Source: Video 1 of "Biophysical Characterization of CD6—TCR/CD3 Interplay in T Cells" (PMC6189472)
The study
The authors use Jurkat T cells, a human T lymphoma line, and several imaging and biophysical methods to study how the surface co-receptor CD6 and the T cell receptor complex (TCR/CD3) behave when the cell meets a stimulating surface.

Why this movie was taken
It follows a live Jurkat cell stably expressing CD6-GFP, with no drug treatment described, as it settles on a glass-supported lipid bilayer carrying laterally mobile anti-CD3 antibody labelled with ATTO647. No CD6 ligand is in the bilayer. Imaging is by TIRF microscopy at 37°C, so signal comes from close to the cell-bilayer interface. Three panels, left to right: CD6 (CD6-GFP, grey), TCR (the anti-CD3 antibody in the bilayer, used to locate TCR/CD3, grey) and MERGE (CD6 green, TCR red, overlap yellow). The printed clock runs from 0 to 7 min over 366 frames, roughly 1.15 s per frame if evenly spaced. The scale bar is unlabelled in the movie; it is 10 µm in the matching figure.

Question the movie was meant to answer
How are CD6 and TCR/CD3 distributed at the contact surface over time, and how do their distributions relate to each other?

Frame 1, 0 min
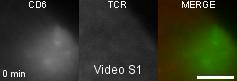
A Jurkat T cell is coming down onto a fluid bilayer that stands in for an antigen-presenting cell, and it does not yet seem to have engaged it. The T cell carries TCR/CD3, which signals through its CD3 chains, and CD6, a co-receptor whose long cytoplasmic tail recruits signalling adaptors. In other T cell-bilayer experiments, mobile ligands bind TCR/CD3, the bound receptors gather into microclusters that trigger kinase signalling, and actin flow carries these toward the contact centre. Here, anti-CD3 supplies that trigger, while the bilayer has no CD6 ligand. Any enrichment of CD6 with TCR/CD3 would therefore have to come from the T cell's own membrane, cytoskeleton or molecular associations rather than from ligand trapping.

At 0 min, CD6-GFP gives a broad, blurred glow with only a few faint brighter spots, so most of the CD6 is probably on membrane still hovering above the bilayer, with perhaps a few first touch points. The anti-CD3 is dim and even beneath the cell, as expected for freely diffusing antibody that TCR/CD3 has not yet gathered. The sharp curved boundary shared by both channels is probably the edge of illumination, not the cell margin. Without TCR clusters, co-distribution cannot yet be judged.

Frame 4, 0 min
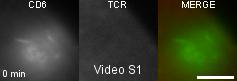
The Jurkat cell is still settling, now probing the bilayer with its surface projections before it has gathered any anti-CD3. Within about 4 s, the whole CD6-GFP glow and its first streaks shift by roughly 2 µm away from the fixed boundary, which supports reading that boundary as the edge of illumination and suggests that the cell is not yet firmly anchored. CD6 is also coming into sharper relief: short streaks appear, then a longer, thin one at the cell's periphery, and a mottled patch forms under the body. These are probably microvilli or filopodia-like folds, held out by actin bundles and carrying CD6 in their membrane, as they dip into the evanescent field. The brightening therefore need not mean that CD6 is clustering; membrane coming closer to the glass would look the same.

Anti-CD3 stays even beneath these structures, so no accumulation of bound TCR/CD3 is detectable. CD6's early pattern thus appears without visible TCR clusters, probably reflecting membrane topography.

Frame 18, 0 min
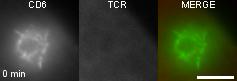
The Jurkat cell is moving from tentative probing to a steadier contact, organised as a ring of close membrane around a less engaged centre. Over roughly 15 to 20 s, the CD6-GFP mottling sharpens into separate patches. These then join into a nearly continuous loop about 6 µm across, with thin projections pointing outward. The loop and several projections now hold roughly the same place, suggesting that the cell has gained a foothold.

The ring is probably a rim of folds and ruffles pressed down by actin polymerisation, with the membrane inside arched slightly away from the bilayer. Because TIRF signal falls steeply with distance from the glass, a dim centre could mean a raised membrane. CD6 moving out of the centre would look similar, and CD6 alone cannot separate the two.

Anti-CD3 still shows no clusters under the ring, so CD6's arrangement here is not following detectable TCR/CD3 accumulation. Adhesion and membrane shape appear to come first.

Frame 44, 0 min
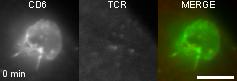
The Jurkat cell has gone from probing to TCR/CD3 engagement and rapid spreading. A fold on the CD6 ring brightens first, and the first faint anti-CD3 punctum then appears almost exactly on it while the ring is still nearly closed, so engagement probably begins where a projection or fold presses on the bilayer. Anti-CD3 comes abruptly into sharper focus at that moment, so weaker puncta could have been missed before, but those now visible go on brightening for some 20 s afterwards, which focus does not explain. The CD6 ring then breaks up, so my earlier reading of it as a steady foothold was premature, although one thin projection stays put. More anti-CD3 spots appear, probably bound TCR/CD3 collecting into microclusters. The contact then widens to roughly 10 µm with a smooth, rounded front on one side, consistent with actin-driven lamellipodial spreading after receptor triggering. On the other side, CD6-rich strands probably mark folds or retraction fibres still tethered to the bilayer.

Some small CD6 spots inside the contact lie over anti-CD3 puncta, the first sign of repeated co-enrichment. With no CD6 ligand in the bilayer, CD6 may be associating with TCR/CD3, though tighter membrane apposition at those points would also brighten it. The brightest CD6, at the base of the strands, has no equally bright TCR counterpart, so folded membrane probably explains much of it.

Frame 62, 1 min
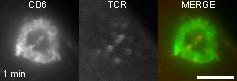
The Jurkat cell is consolidating its contact into a broad peripheral band around a dimmer centre, while anti-CD3 gathers TCR/CD3 into stronger clusters. Over roughly 20 s, the smooth front stops advancing, pulls back slightly and becomes ruffled. Opposite it, the CD6-rich strands shorten and the space between them fills in, probably as actin protrusion and contraction turn tethered folds into continuous close contact. The two sides thus even out, rather than the cell spreading steadily.

TCR/CD3 puncta brighten and some merge into a short streak in the centre, although others remain under the band, so central transport is far from complete. Faint CD6 spots trace this streak, standing out from their dim surroundings, which strengthens the case for local co-enrichment without a CD6 ligand. Anti-CD3 pulling the membrane closer there could still contribute. Most CD6 remains in the band. Its brightest corner carries only a faint anti-CD3 punctum, with less than half the contrast of the main ones, so CD6 there is out of proportion to TCR/CD3 and probably marks folded membrane.

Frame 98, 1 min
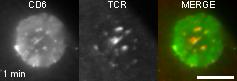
The Jurkat cell has spread into a fuller, rounder contact, about 14 µm across, while TCR/CD3 clusters coalesce inside it. CD6 now covers nearly the whole contact instead of a band: its level in the centre rises steadily from about two-thirds to more than four-fifths of that in the rim, probably because the central membrane has flattened onto the bilayer. Abrupt refocusing midway through the interval exaggerates how suddenly the sharp puncta appear.

Once focus is regained, several small anti-CD3 puncta merge into one elongated cluster and the central streak thickens and shortens, consistent with actin-driven gathering of bound receptors. Scattered outer puncta remain, so no single central cluster has formed.

CD6 spots match nearly all the main clusters, strengthening the case for association without a ligand. Yet CD6 stays about level in the streak, and fades in a neighbouring spot, as anti-CD3 brightens in both, so CD6 does not accumulate in proportion. That suggests loose or partial association, with bleaching or membrane movement possibly contributing. The CD6-rich corner still overlies an anti-CD3 punctum, though CD6 there is disproportionately bright, probably from folded membrane.

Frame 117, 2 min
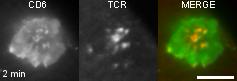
The Jurkat cell has stopped spreading evenly and is reshaping its contact, probably because actin protrusion and contraction now differ around the rim. Radial CD6 striations, likely shallow folds, appear near the edge. The CD6-bright corner then extends by over 1 µm while the opposite upper margin retracts, and a notch opens between two prongs at the lower edge. Anti-CD3 puncta lie at the corner and prongs, so TCR/CD3 binding may help tether these points. The corner punctum travels about 1.5 µm outward with the membrane, against the usual centripetal transport.

Inside, the main TCR/CD3 clusters draw closer together without fully merging; faint outer ones dim, though gradually softening focus could account for that. CD6 stays with the clusters. Its central streak breaks into small spots over the brightest TCR/CD3 cluster, but CD6 remains highest at the middle of that cluster and falls off around it, so the dense core is not excluding CD6. The CD6 excess there nevertheless shrinks a little as the anti-CD3 cluster grows, again suggesting that CD6 does not accumulate in proportion, although membrane topography could contribute at this resolution.

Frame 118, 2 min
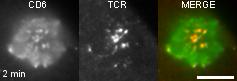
The Jurkat cell now holds its spread contact while TCR/CD3 clusters persist inside it. The outline, corner and two prongs stay nearly in place, so adhesion and contraction are probably close to balance. Sharper focus in both channels accounts for much of the new detail, including the small anti-CD3 puncta that dot the outer contact.

TCR/CD3 also lies along a thin diagonal line joining one of the upper clusters to the brightest one, and along a faint arc from the corner toward the centre. These may be receptors lined up along membrane folds or actin structures. In other Jurkat-bilayer work, actomyosin arcs sweep clusters inward (PMC5560663), but no such movement is evident here.

The arc's outer stretch runs along a CD6-bright band just inside the margin, and its inner stretch follows a weaker CD6 ridge, so a membrane fold carrying both proteins is a likely explanation. CD6 also remains enriched at the main clusters, in the brightest one as well as in the compact cluster below it.

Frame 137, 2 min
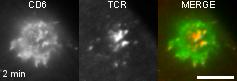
The Jurkat cell has tipped from holding its contact to contracting it, so the balance I proposed was short-lived. Over roughly 20 s, the margin draws in progressively, narrowing the contact by about 2 µm, and its outline becomes lobed. The corner and two prongs stay nearly fixed while membrane withdraws between them, and a thin CD6-positive strand, probably a retraction fibre, remains at the upper edge. Persistent anti-CD3 puncta at the corner and prongs support TCR/CD3 binding as a tether. Actomyosin contraction or weaker rim protrusion could drive the retreat.

Inside, the upper TCR/CD3 clusters draw together with the brightest one into a nearly continuous mass, and the compact cluster below elongates toward it. The faint arc breaks up near the clusters while its outer stretch stays where it was, now under a retracting lobe, so it does not sweep inward intact.

CD6 still marks the smaller clusters strongly, but the dense core gains anti-CD3 signal without matching CD6, supporting partial association. Bright CD6 in the retracting lobes has little TCR/CD3 beneath it and probably reflects bunched membrane.

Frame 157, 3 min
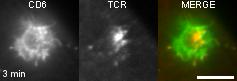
The Jurkat cell keeps contracting, rounding its contact and drawing its TCR/CD3 clusters into one off-centre mass. Over roughly 20 s the CD6-rich margin pulls away from the corner, leaving a small anti-CD3 punctum with a CD6 spot outside the body, probably an anchored retraction fibre. One prong thins but holds its punctum, while the other withdraws and its punctum shifts inward and fades, so not every TCR/CD3 tether resists contraction. Inward pull by actomyosin probably also merges the main clusters into a denser core with a short tail.

Late in the interval, a smooth CD6-poor area opens beside this core and a CD6 rim forms around it. The membrane has probably lifted there, perhaps over an organelle or as actin clears, although lateral CD6 loss would look the same. The void does not sit on TCR/CD3, so it is not exclusion by the dense cluster. CD6 instead brightens across the core's upper part, so the core now gains CD6 along with anti-CD3, though bunched membrane could contribute.

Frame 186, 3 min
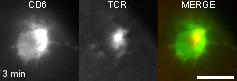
The Jurkat cell is polarising its contact, concentrating CD6 on the same side as its TCR/CD3 mass while the opposite side becomes smooth and evenly dim. Over roughly 35 s both flanks draw in, and the CD6 rim around the void breaks up, so that lifted area was short-lived or spread into the smooth side. CD6 brightens first over the upper part of the TCR/CD3 core, then down that flank into a continuous crescent. Asymmetric actomyosin contraction probably bunches folded membrane there; CD6 flow within the membrane or delivery from nearby vesicles could also contribute.

The TCR/CD3 core stays in place and keeps about the same size, becoming brighter and smoother in outline as its lower satellites shrink or fade. The outlying corner and prong puncta also dim, but focus softens too, so whether these tethers are weakening is unclear.

Bright CD6 now covers most of the core, although the crescent is centred about half a micrometre toward the outer flank and leaves part of the core's inner edge less bright. It also extends well beyond TCR/CD3, so the overlap shows shared polarity more clearly than specific association.

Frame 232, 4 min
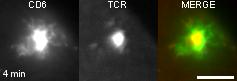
The Jurkat cell is collapsing its contact onto the TCR/CD3 mass, leaving a compact, synapse-like centre with one ragged remnant of its broad footprint. Over roughly 55 s the smooth, CD6-poor side withdraws from its upper margin first, narrows to a lobe and finally thins into a ragged patch, probably because membrane peels off the bilayer as actomyosin contracts. Wispy CD6 strands appear above and beyond the opposite flank, likely retraction fibres or fresh filopodia.

TCR/CD3 stays in place while its core rounds up and brightens and the lower tail shortens, consistent with the last nearby clusters being drawn in. Once focus sharpens, the outlying corner punctum proves to persist on the retracting side and another shows above the core, while the last prong punctum is lost, so some tethers outlive others.

CD6 shifts from a crescent to a compact body centred on this core, making specific association more plausible than shared polarity alone. Yet CD6 still extends beyond TCR/CD3, bunched membrane could contribute, and display saturation hides their relative amounts.

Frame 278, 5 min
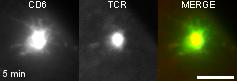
The Jurkat cell is finishing the collapse of its contact. Over roughly 55 s the ragged CD6 patch on the retracting side narrows to a wedge, brightens in spots and folds into the central body, which widens toward that side and rounds up. This is probably actomyosin contraction bunching the last spread membrane. Thin, straight CD6 strands stay behind, one reaching the persistent anti-CD3 punctum, which supports a retraction fibre anchored by bound TCR/CD3. Strands on the opposite flank shorten and fade, while the punctum above the core fades, so those contacts are probably releasing, though slightly softer focus at the end contributes.

The TCR/CD3 core stays in place and becomes rounder as its tail shrinks, so receptor gathering is nearly complete. CD6 is now almost concentric with it but still forms a wider halo. That fits association plus CD6 on surrounding folded membrane, and saturation of both signals prevents telling how much is specific.

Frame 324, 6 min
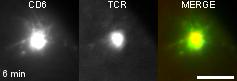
The Jurkat cell is nearing a stable end state, with a compact CD6-rich body over one TCR/CD3 core, but one small TCR/CD3 cluster is still being reeled in. The last shoulder of spread membrane is absorbed within roughly the first 15 s, after which the body barely changes, so contraction of the main body seems largely spent.

On the retracting side, the remaining CD6 strands resolve into two beads. The inner one carries an anti-CD3 punctum, and the two move inward together by about 1.2 to 1.5 µm over some 30 s, until the punctum joins the core as a tapered shoulder. That is about 0.05 µm/s, close to the TCR cluster speed measured in other Jurkat synapses (about 46 nm/s, PMC12936205), so actin-driven transport along a retraction fibre is a likely cause. The outer bead, equally bright in CD6 but with no detectable anti-CD3, stays almost fixed. TCR/CD3 binding therefore need not be its tether, and the inner punctum is unlikely to be CD6-GFP signal leaking into the anti-CD3 channel. The outlying anti-CD3 punctum dims but stays visible. Fine CD6 projections above the core keep changing shape, so those contacts are not simply releasing.

The TCR/CD3 core otherwise holds its position, and CD6 remains nearly concentric but broader. The paired travel of CD6 and TCR/CD3 outside the bunched body fits association without a CD6 ligand, though both could simply ride the same membrane fold.

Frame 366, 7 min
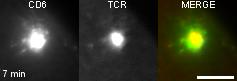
The Jurkat cell is holding its compact, synapse-like end state, with only the fine projections around it still active. Over roughly 50 s the CD6-rich body keeps its place and size, so large-scale contraction appears finished. On the flank away from the retraction fibres, a CD6 spot appears beyond the body, becomes a short streak and draws inward by about 2.5 µm in some 25 s, probably a filopodium or membrane fold being reeled in by actin flow. On the retracting side, the inner bead stays against the body, next to the shoulder where anti-CD3 joined the core, while its long strand fades, and the outer bead stretches into a streak pointing inward, still without detectable anti-CD3.

The outlying anti-CD3 punctum brightens again in place, with a faint CD6 spot over it, so this small TCR/CD3 contact persists; shifting focus probably explains much of its change in brightness.

The TCR/CD3 core stays fixed and keeps its size within the broader CD6 halo. The movie thus ends with sustained CD6-TCR/CD3 co-distribution without a CD6 ligand, consistent with association, though saturation and bunched membrane prevent proof of direct binding.

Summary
A T cell reads a surface by coupling receptor binding to its actin skeleton: anti-CD3 captures TCR/CD3, bound receptors cluster, and the cell spreads, then contracts. Early in minute 0, the Jurkat cell probed the bilayer with CD6-bearing projections and formed a transient CD6 ring while anti-CD3 stayed even. Later that minute, TCR/CD3 puncta appeared, the first on a CD6-bright fold of the ring, and the contact widened. By 1 min, CD6 formed a peripheral band around a dimmer centre containing TCR/CD3 clusters. The contact reached about 14 µm, and at 2 min CD6 covered it with bright spots at the main clusters. Midway through minute 2, the margin began to retract unevenly, probably through actomyosin contraction, while some outlying TCR/CD3 puncta stayed put. Around 3 min, CD6 concentrated on the TCR/CD3 side, and by 4 min the clusters had become one compact core. The remaining spread membrane was absorbed by about 6 min, when one last TCR/CD3 punctum travelled into the core together with a CD6 bead. At 7 min, a CD6-rich body still surrounded a stable core while fine projections kept moving.

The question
The movie answers the distribution question clearly for this cell, but the relationship only partly. CD6 begins diffuse without TCR/CD3 clusters (0 min) and is mostly peripheral while small CD6 spots mark central clusters (1 min). It is then broad but locally enriched at the main clusters, including the middle of the densest one (2 min), and finally concentrated over one TCR/CD3 core (4 and 7 min). CD6 therefore increasingly co-distributes with TCR/CD3 without a ligand in the bilayer, consistent with association. In Jurkat-Raji conjugates, too, CD6 reached the synapse without binding its ligand CD166 but needed its cytosolic tail (PMC11127300). The frames around 2 min are the best evidence, because separate spots match, and the paired travel near 6 min adds to it; in the final body, saturation and probable membrane bunching blur specificity. In the paper's second movie, where TCR spots stay scattered, CD6 also marks many of them, so overlap does not require a collapsed contact. Much CD6 always lies outside TCR/CD3, and direct binding is not shown.

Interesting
First, a fold on the CD6 ring brightened, the first TCR/CD3 punctum appeared on it, and the ring then broke up. It could be a ruffled probing contact that triggering remodels. Anti-CD3 sharpened in focus at that moment, so the exact start of clustering is uncertain, although the puncta kept brightening afterwards; the cause is a guess. A membrane dye, an actin reporter and a non-binding control antibody would test it.

Second, some TCR/CD3 puncta escaped central transport. The corner punctum first moved outward, then remained beside a CD6-positive strand as the body retracted. Receptor binding may anchor retraction fibres. I am only moderately confident, because one lingering CD6 bead lacked detectable anti-CD3, while its neighbour carried anti-CD3 and was reeled in. Releasable anti-CD3 and interference reflection imaging could test this.

Third, the contact collapsed within minutes, one-sidedly toward the TCR/CD3 mass, after a transient CD6-poor void opened beside the core. Contraction may outcompete adhesion, perhaps if integrin ligand is limited; the void may be lifted membrane. I am confident of the collapse, less so of the causes. Adding ICAM-1, inhibiting myosin and imaging membrane height would help.

